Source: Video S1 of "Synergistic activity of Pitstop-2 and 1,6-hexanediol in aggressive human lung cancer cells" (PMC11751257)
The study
The authors test two compounds, 1,6-hexanediol (1,6-HD) and Pitstop-2 (an inhibitor of clathrin-mediated endocytosis), alone and combined, on human non-small cell lung cancer cells, measuring viability and motility, and check the safety of the combination in C. elegans.

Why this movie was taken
It belongs to a set of four motility recordings of A549_3R, a highly metastatic line derived from A549 lung adenocarcinoma cells, on a 2D collagen matrix at 37 °C. By file order it is most likely the recording with no compound, the reference for the other three, but this is unsure: the files carry no labels, and it could be one of the treated recordings (30 min in 1% 1,6-HD, 30 µM Pitstop-2, or both, washed out before filming). Single-panel, unlabelled greyscale transmitted-light time-lapse; no fluorescent marker. One frame every 600 s for 10 h (61 frames). No clock or scale bar is printed; scale not known.

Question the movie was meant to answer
How do these cells move and what shapes do they take over 10 h, as a basis for comparing conditions?

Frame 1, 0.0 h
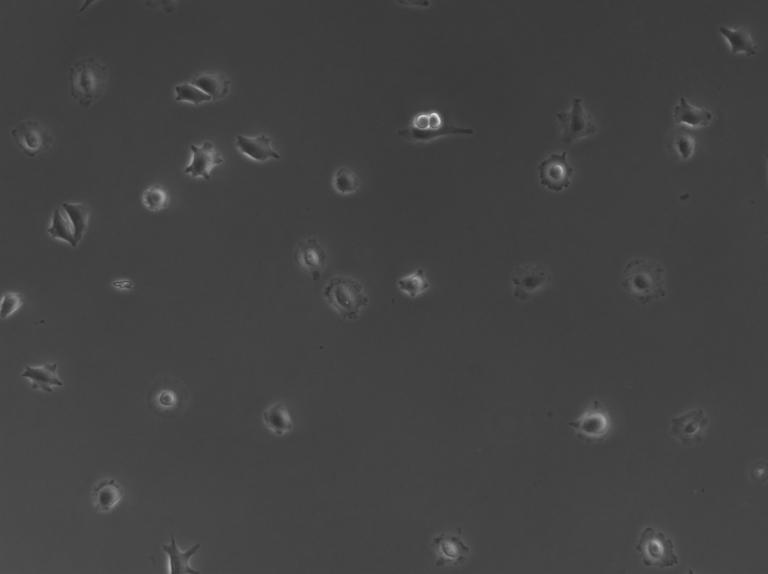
These are A549_3R lung carcinoma cells on collagen, seeded so sparsely that most of the roughly thirty cells sit alone and their movement should depend mainly on their own machinery. In cells of this kind, integrins grip the collagen, actin polymerisation pushes out a thin lamellipodium, and myosin II pulls the body forward and frees the rear. Clathrin-mediated endocytosis helps recycle integrins, the step Pitstop-2 is meant to block, while 1,6-HD disrupts weak hydrophobic interactions, including those holding many biomolecular condensates together. The recording asks how far and in what shape the cells travel, probably without either compound.

At the start most cells are attached, but they differ in how far they have spread and polarised. Several have a thick central body ringed by a thin, scalloped margin, which suggests protrusion in all directions with no chosen front. Others are angular, with pointed corners that are probably adhesion sites under tension, and one is drawn out into a spindle. A few remain compact with bright phase halos, so they are thick and little spread. Two bright spheres touching the spindle cell could be daughters of a recent division or loosely attached, perhaps dying, cells; later frames should help decide. A few cells lie in pairs, possibly sisters. Motility cannot be judged yet.

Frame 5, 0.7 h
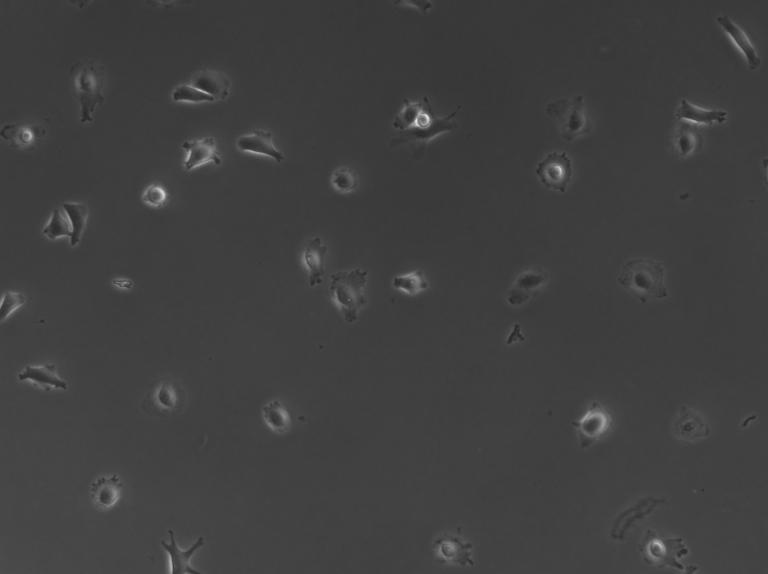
The cells are mainly breaking symmetry rather than travelling. Several that protruded all round now concentrate growth at one or two ends: one of the two neighbouring central cells widens into a ruffled margin on one side and narrows opposite, and the upper-left cell pushes out a long, blunt process within the first 20 min. The angular cell at the upper right stretches into a long, narrow shape. Probably Rac-driven actin assembly is becoming confined to chosen edges while myosin II tension suppresses the rest. Most cell bodies have shifted by less than a cell length, and some remain round, so polarisation is uneven.

The two bright spheres now look more like daughters of a division than dying cells: by 0.5 h one has flattened and begun extending pointed protrusions, as cells do when they rebuild adhesions after mitosis. Its partner is still round, and division itself was not seen. The spindle cell beneath them has shortened and become angular.

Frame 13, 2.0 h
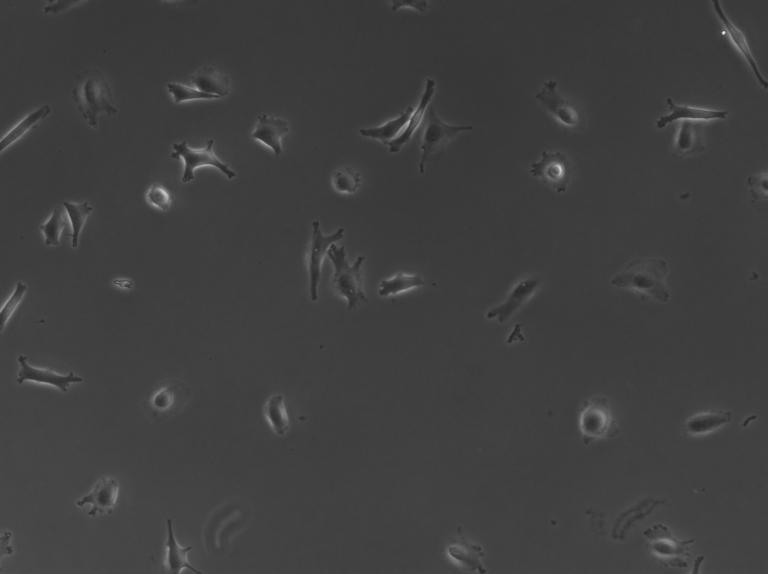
Many cells are now turning early polarity into elongation, but opposing protrusions stretch them more than they carry them forward. The left central cell draws out into a spindle with a forked end. Its neighbour's broad ruffled margin breaks up into separate fingers, one of which reaches the spindle cell by 2.0 h. The upper-left angular cell pulls into a multipolar shape with concave sides, probably myosin II tension between adhesions that hold at several ends. Nearby, a cell turns from elongated to fan-shaped, so polarity is still reversible. The rounded cell near the left edge becomes a long spindle within about an hour.

The second bright sphere has also spread: it flattens by about 1.3 h, and by 2.0 h both former spheres are slender spindles. That rules out dying cells and strengthens the case for daughters, without proving it.

Several cells remain round, so the response is uneven. Recovery after drug washout could also produce such delayed elongation, so condition stays unsettled.

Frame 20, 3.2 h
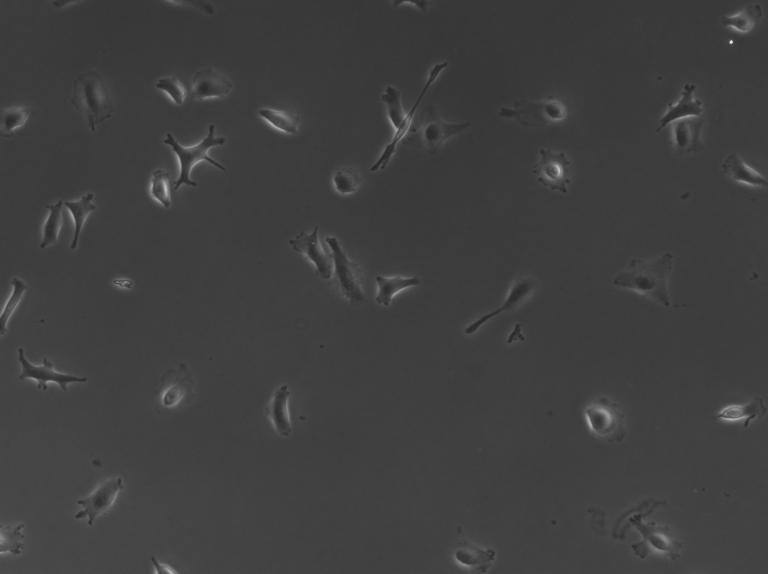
Some cells now resolve the tug-of-war between opposing ends by letting go at one of them. The long spindle at the upper right keeps its tail until 2.7 h, then recoils into a compact cell within one 10 min interval. The spindle at the left edge also shortens sharply by 3.0 h, and the cell beneath its round neighbour at the upper left withdraws its tail by 3.2 h. Slow stretching followed by sudden recoil suggests that myosin II tension builds until rear adhesions fail or disassemble.

The left central spindle couples release to advance: it spreads a ruffled margin at its upper end by 2.7 h, then draws in its lower tail, shifting the body toward the new front.

Elsewhere the stalemate holds. The multipolar cell keeps several arms, one now very thin, and barely travels. One presumed daughter thins and lengthens while the other shortens.

In other cells, clathrin helps disassemble adhesions, but recoil alone cannot show whether that pathway is intact here.

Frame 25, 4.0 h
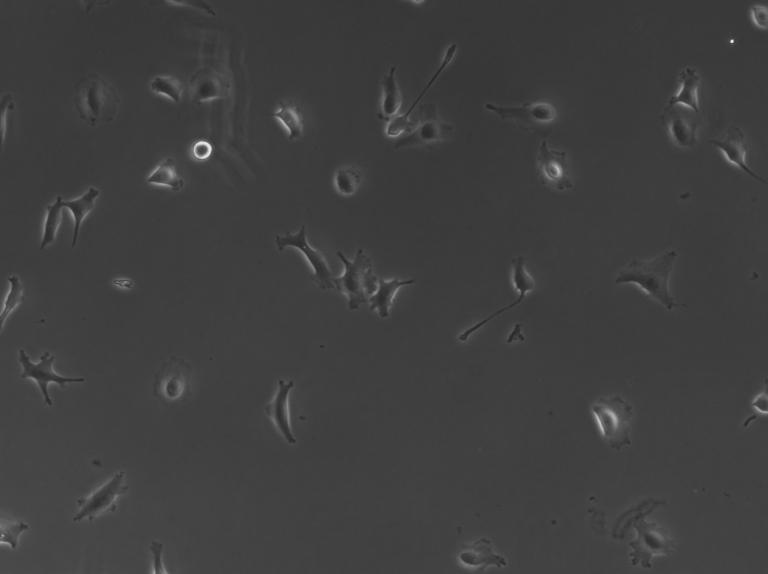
The multipolar cell abandons its tug-of-war by releasing every arm almost at once. It holds four processes through 3.7 h, collapses into a thick, angular body within 10 min, and is a smooth sphere by 4.0 h. This is probably mitotic rounding, in which Cdk1 activity dismantles most adhesions while RhoA and myosin II stiffen the cortex. The lack of obvious blebs argues against apoptosis, but simple detachment remains possible; division into two cells would decide. Its neighbour contracts to a bright, compact form around 3.5 h, then spreads into a triangle by 4.0 h, so rounding alone does not prove mitosis.

The longer presumed daughter releases only its lower end by 3.7 h, gathering its body there. Its thin upper process does not merely hold on: the paddle-shaped tip advances by about one rounded-cell diameter between 3.2 and 4.0 h, so the front keeps protruding while the rear contracts. The spindle right of centre reverses polarity: the process it had led with earlier thins into a tail as its body pulls the other way, so adhesion at the old front still holds. The left central cell extends its branched front, while its neighbour broadens and meets the spindle-shaped cell beside it, with no clear repulsion yet.

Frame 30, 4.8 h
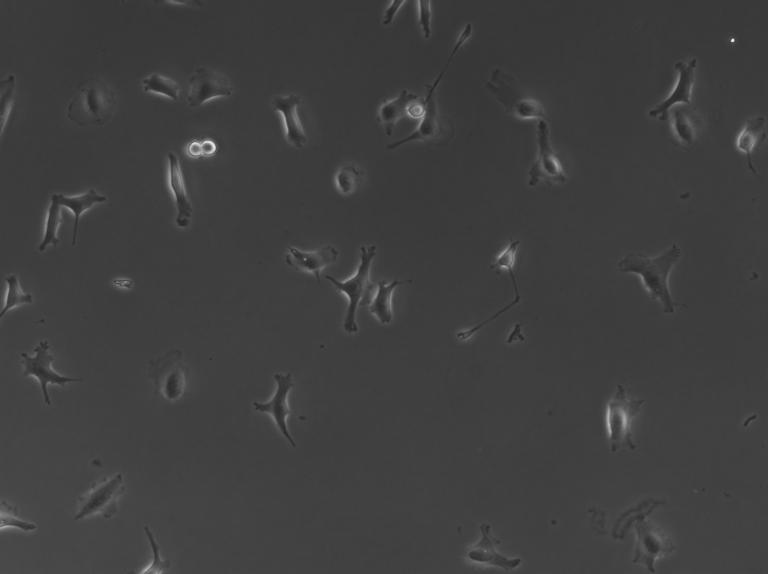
The rounded former multipolar cell was in mitosis: it divides between 4.2 and 4.3 h into two equal bright daughters, which rules out simple detachment. They stay round and touching through 4.8 h, so respreading has not begun. Division shows that its spindle and cytokinetic machinery work, but does not identify the condition.

Elsewhere, cells reverse polarity. The long-tailed cell above right of centre widens its narrow process into a thin lamella between 4.3 and 4.5 h, turning rear into front. The left central cell does the opposite: its branched front narrows, a ruffle opens on another side by 4.5 h, and the old front recoils by 4.8 h. Probably Rac-driven actin assembly and myosin II contraction have changed places in these cells.

The spindle right of centre remains tethered; its bent tail suggests an adhesion partway along. The longer presumed daughter rounds its body while the tip of its upper process keeps advancing, and the body follows along the strand. A contracted cell body can therefore coexist with an active front at the far end of a long, thin process.

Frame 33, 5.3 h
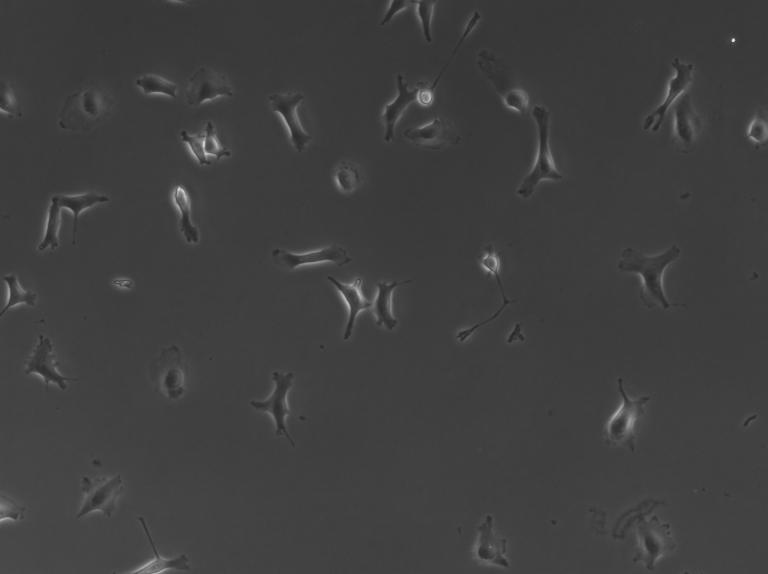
The new daughters are re-entering the adherent state: they push out short, blunt protrusions by 5.0 h, about 40 min after dividing, and flatten into angular cells side by side by 5.3 h. As mitotic cortical tension relaxes, integrin adhesions are probably re-forming. This matches the respreading of the earlier spheres and makes their origin as sisters more plausible.

The spindle cell below them recoils its upper tail between 5.2 and 5.3 h, gathering its body toward the opposite end. In the same interval, the multi-armed central cell retracts its upper arm but keeps the others, so release can be confined to one adhesion site. The left central cell instead stretches from a compact form into a bipolar one.

The right-edge cell rounds by 5.2 h but is already less round at 5.3 h without dividing, which fits contraction better than mitosis. The spindle right of centre also contracts its body, yet its bent tail stays anchored.

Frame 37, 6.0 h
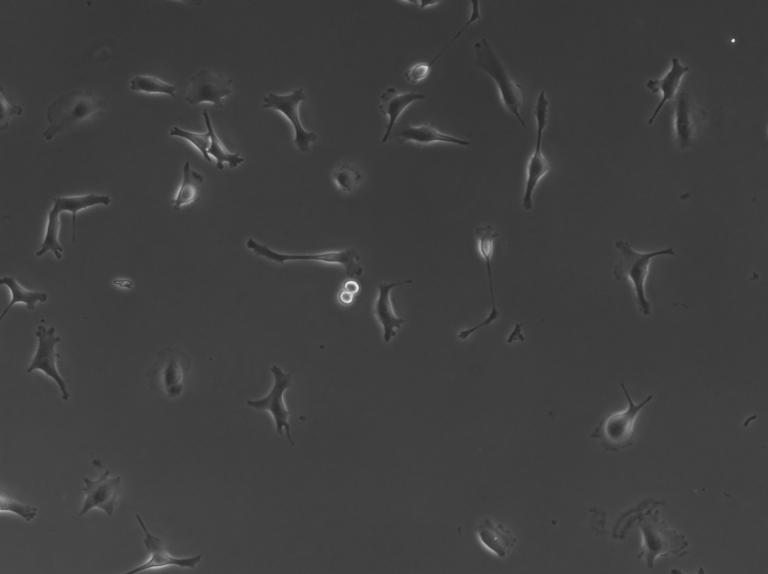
The multi-armed central cell enters mitosis and divides: it withdraws its remaining arms and rounds up between 5.3 and 5.5 h, stays spherical through 5.8 h, and is two equal daughters by 6.0 h. The selective arm release I described earlier was therefore probably the start of mitotic rounding rather than a migratory step. As in the first division, a sphere becomes two cells in roughly half an hour.

The first division's daughters now extend slender arms away from each other while staying in contact, so they have regained polarised protrusion within about 1.7 h of dividing. Below them, the short spindle reverses again: it builds a process at its upper end, then releases its lower tail between 5.7 and 5.8 h.

The left central cell keeps both ends attached and stretches further, mainly at its left end. The tethered spindle right of centre gives up the adhesion partway along its tail: at 5.5 h a short side branch marks the old bend while a new one forms nearer the tip, and by 5.8 h the upper tail runs straight to the new site. Tension has probably pulled the tail off one attachment onto the next, while its far tip still holds.

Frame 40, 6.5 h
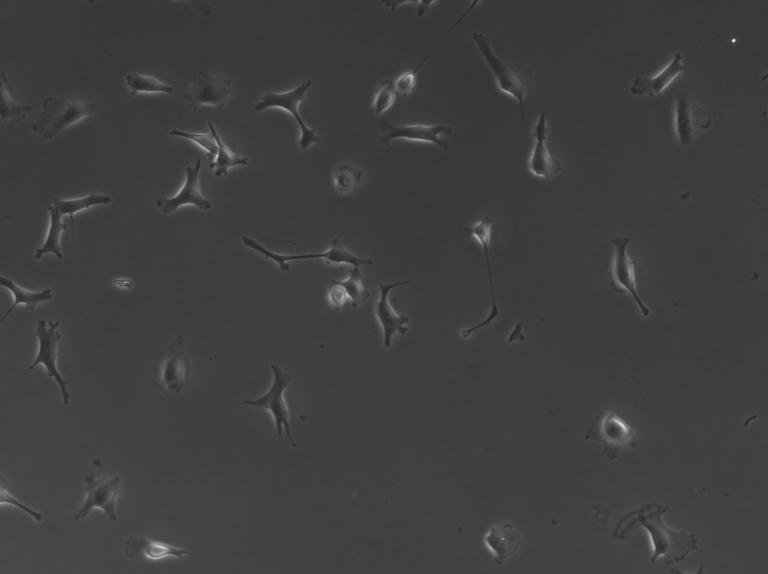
Tail release now dominates, and it often leads to repolarisation. Of the two neighbouring cells above centre, the lower recoils its right tail by 6.2 h, then broadens that same end and re-extends it by 6.5 h, so a former rear resumes protruding within about 20 min. Collapsing a tail probably frees membrane and relieves tension, letting Rac-driven actin assembly restart there. The upper cell loses both tails and rounds up beside the tethered bright cell. The long spindle to their right drops its lower process only after 6.3 h. These staggered releases suggest cell-by-cell adhesion failure rather than a shared disturbance.

The second division's daughters respread unequally: one is flat with short protrusions by 6.5 h, while its sister remains thick. The left central cell's front lies close to them until 6.3 h, then becomes a process pointing past them, possibly steered by contact.

The lower-right cell withdraws both arms by 6.3 h but keeps a thin margin, so mitosis is unproven. The tethered spindle right of centre still holds its tail.

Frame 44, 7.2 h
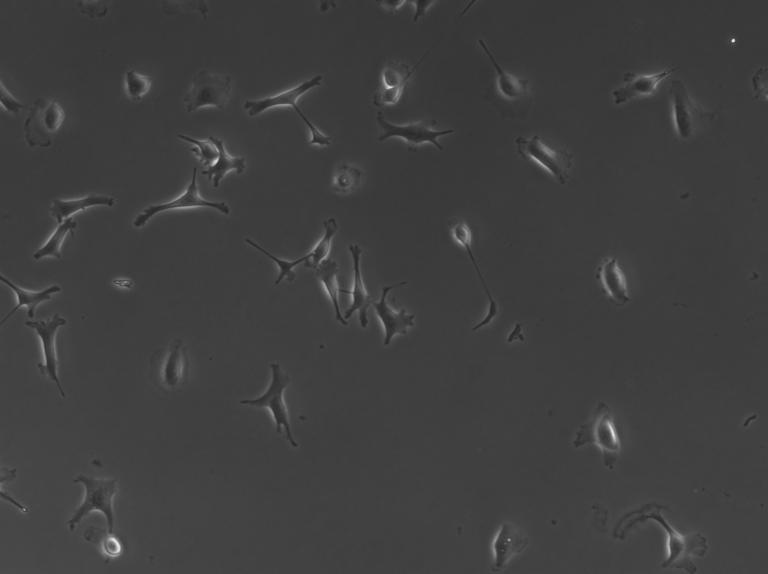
The second division's daughters rebuild polarity while still joined. The thicker sister flattens by 6.7 h, and both stretch into parallel spindles by 6.8 h. A thin strand between their flanks persists through 7.2 h, probably the intercellular bridge with its midbody. If so, abscission is unfinished more than an hour after the cells separated into two bodies, and their traction may be pulling on the bridge.

The left central cell replaces its right-hand process with an upward one by 6.8 h, while its two thick regions draw closer together. The cell at the upper right rounds, then elongates along a new diagonal axis by 7.0–7.2 h, so tail collapse again precedes repolarisation.

The lower-left cell drops its tail and becomes a bright, compact body by 6.8 h, but keeps travelling about two body widths behind a faint margin, which favours migration over mitosis. The lower-right cell re-extends processes without dividing, making mitosis unlikely. The tethered spindle loses its broad front, and the far tip of its tail now lets go gradually, drawing in toward the crescent-shaped bend. The bend is taking over as the rear anchor, so the tail survives by passing its load from one adhesion to another.

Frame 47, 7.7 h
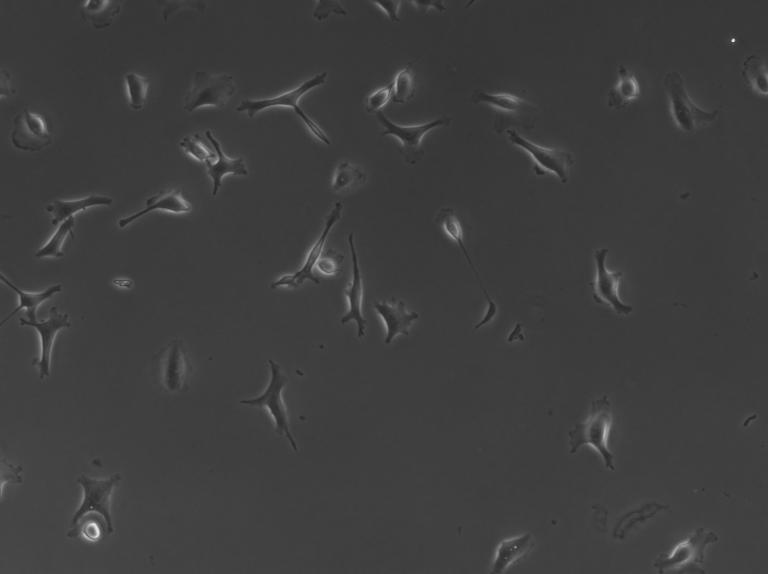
The second division's daughters become mechanically separate. By 7.5 h the thin strand between them is gone, and the left sister has pulled in its lower tail and rounded against the left central cell, while the right sister remains a long spindle. This fits completed abscission, but a membrane tether snapped by the recoil would look similar at 10 min intervals. The left central cell loses its long left process by 7.5 h and straightens into a spindle.

Other cells release adhesions one by one. The three-armed left cell drops its upper arm by 7.3 h and its right arm by 7.7 h, leaving a single tail. The upper cell right of centre loses its tail by 7.3 h, then elongates along a new axis, so release again precedes repolarisation.

The bottom-right cell lets go of a loose strip of material that settled beside it from the medium at 0.3 h. Its arm had reached this strip by 3.2 h and was stretched to a thread still ending there at 7.3 h; by 7.5 h the arm recoils into the body. The strip keeps its place and outline, so rear detachment here looks clean, with no sign that the cell left membrane behind. The tethered spindle regrows a small front, yet its tail still holds.

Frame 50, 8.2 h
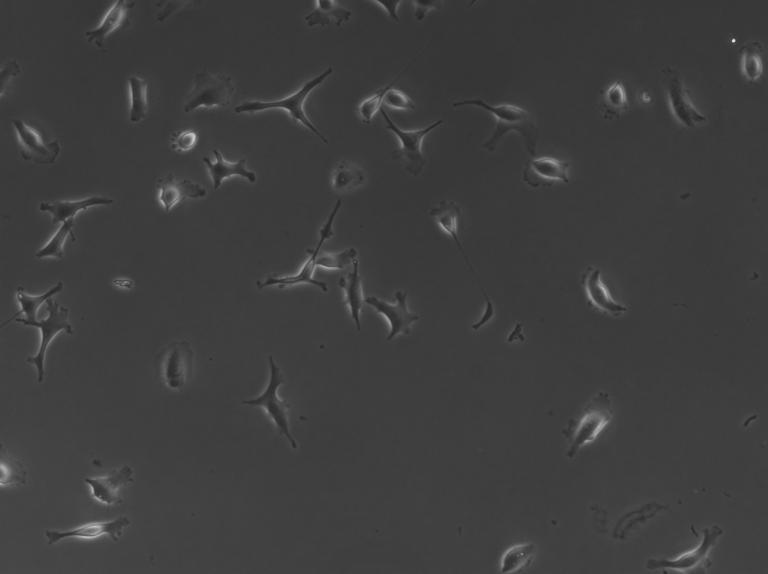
Cells now pull apart from contact and complete some migration steps. The left cell with a single tail opens a ruffled front at 7.8 h, widens it by 8.0 h, then releases its tail by 8.2 h. As in the left central cell near 2.7–3.2 h, protrusion precedes rear release, the order that favours advance; most later releases came before the new front.

The rounded left sister respreads within 10–20 min, sending a lamella toward the right sister. As they meet, the right sister withdraws its upper process between 8.0 and 8.2 h. This probably reflects contact inhibition, although a coincidental tail recoil is possible. The first division's daughters, in contact since 4.3 h, finally separate by 8.0 h; the left one rounds amid short projections, probably retraction fibres. Less than 4 h after its own division another mitosis would be very early, as A549 cultures double in about 24 h (PMC7781920), so contraction is the likelier cause. At the lower left, the bright cell elongates and separates from its flat neighbour.

The tethered spindle's tail has thinned to a faint thread by 8.2 h but still runs unbroken to its crescent-shaped end, so the rear anchor carries the load along a very slender strand.

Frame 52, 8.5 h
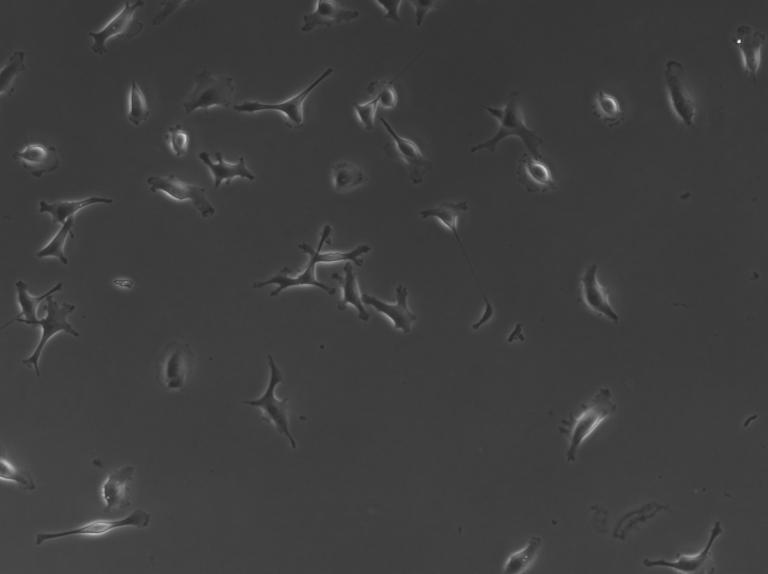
Myosin-driven release now probably reshapes several cells by removing single arms while their other adhesions hold. The cell right of the upper central pair loses its upper-right arm by 8.3 h and stretches into a spindle with a faint lamella opposite its remaining tail. Its right-hand neighbour keeps a long left process until 8.3 h, then pulls it to a stump and flattens into a star by 8.5 h, so one tail's recoil need not advance a cell. The left central cell likewise shortens its upward process.

The right sister recoils its lower tail by 8.3 h but re-extends toward its neighbour by 8.5 h, while the left sister elongates; contact has not stopped protrusion.

The tethered cell widens its front into two lobes, probably reinforcing traction, and its thin strand still runs to the same rear anchor. The rounded daughter of the first division elongates slightly without dividing, as expected if it had only contracted.

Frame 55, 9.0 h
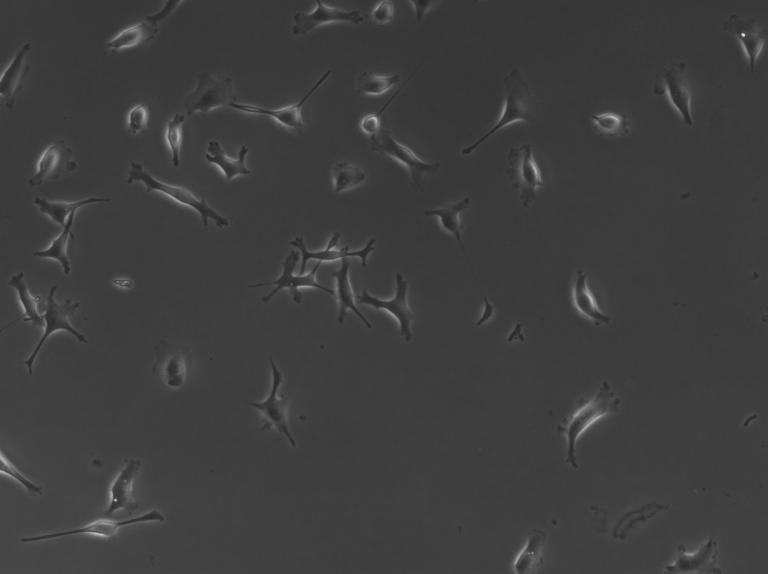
The star-shaped cell resolves its competing arms into one front-rear axis. It loses its upper-left arm by 8.7 h and its lower-right arm by 8.8 h, leaving one tail opposite a broad, faint lamella; the tail then thins as the body draws away. Probably Rac-driven actin assembly now dominates one edge while myosin II contracts the rest. Its lower neighbour, freed of contact, widens a ruffled margin by 8.8 h.

In the upper central pair, the lower cell reaches the spindle below by 8.8 h, then collapses into a small sphere within 10 min. A long, taut strand still holds it, favouring contraction over mitosis. This is the presumed daughter that has trailed a strand since 3.7 h; it slipped beneath its partner around 7 h.

The bottom-right cell drops both arms in sequence, flattening into a ruffled form, whereas a left-hand cell stretches at both ends. The rounded daughter of the first division becomes a spindle undivided, so its rounding was contraction. The tethered spindle's strand is at its faintest by 9.0 h, yet still continuous, and its body does not recoil, so the rear anchor is holding.

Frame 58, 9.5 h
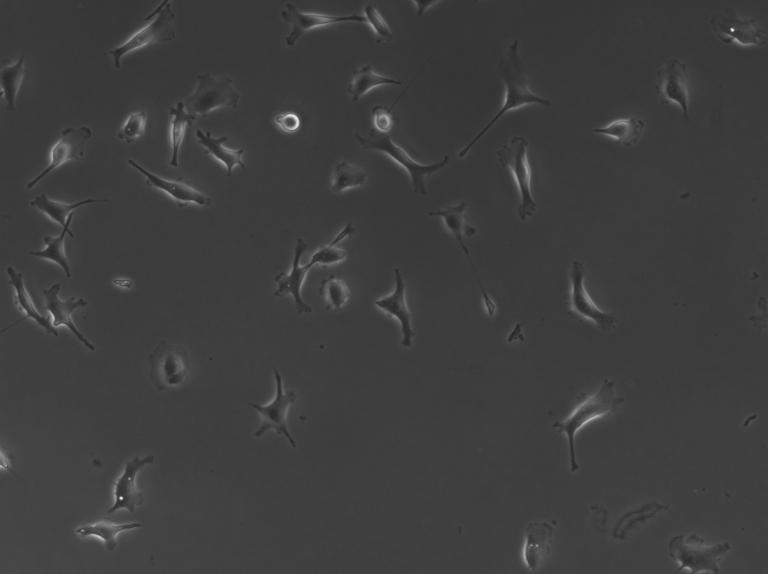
The spindle upper left of centre abruptly gives up both of its adhesive ends. It stays stretched through 9.2 h, draws both processes back to looped stumps by 9.3 h, and is a bright sphere by 9.5 h. This resembles the two earlier mitotic entries, so Cdk1-driven adhesion loss with cortical stiffening is likely, but only division would confirm it.

In the central cluster, one cell lets go of its upper neighbour and its lower tail, becoming compact with a scalloped margin. It is neither as spherical nor as bright, which favours contraction. The long lower-left spindle recoils both ends between 9.3 and 9.5 h.

The former star-shaped cell grows a side arm by 9.3 h as its broad lamella narrows, so its single-front polarity was temporary.

The tethered cell's rear anchor slips a second time: from 9.2 h the end of the strand changes from a crescent to a teardrop pointing along it, and by 9.5 h it lies nearer the body by almost one rounded-cell diameter. The strand holds, so the anchor probably gives way in steps under tension. The small sphere shows a slight margin but stays undivided half an hour after rounding, by when the earlier mitotic spheres had split.

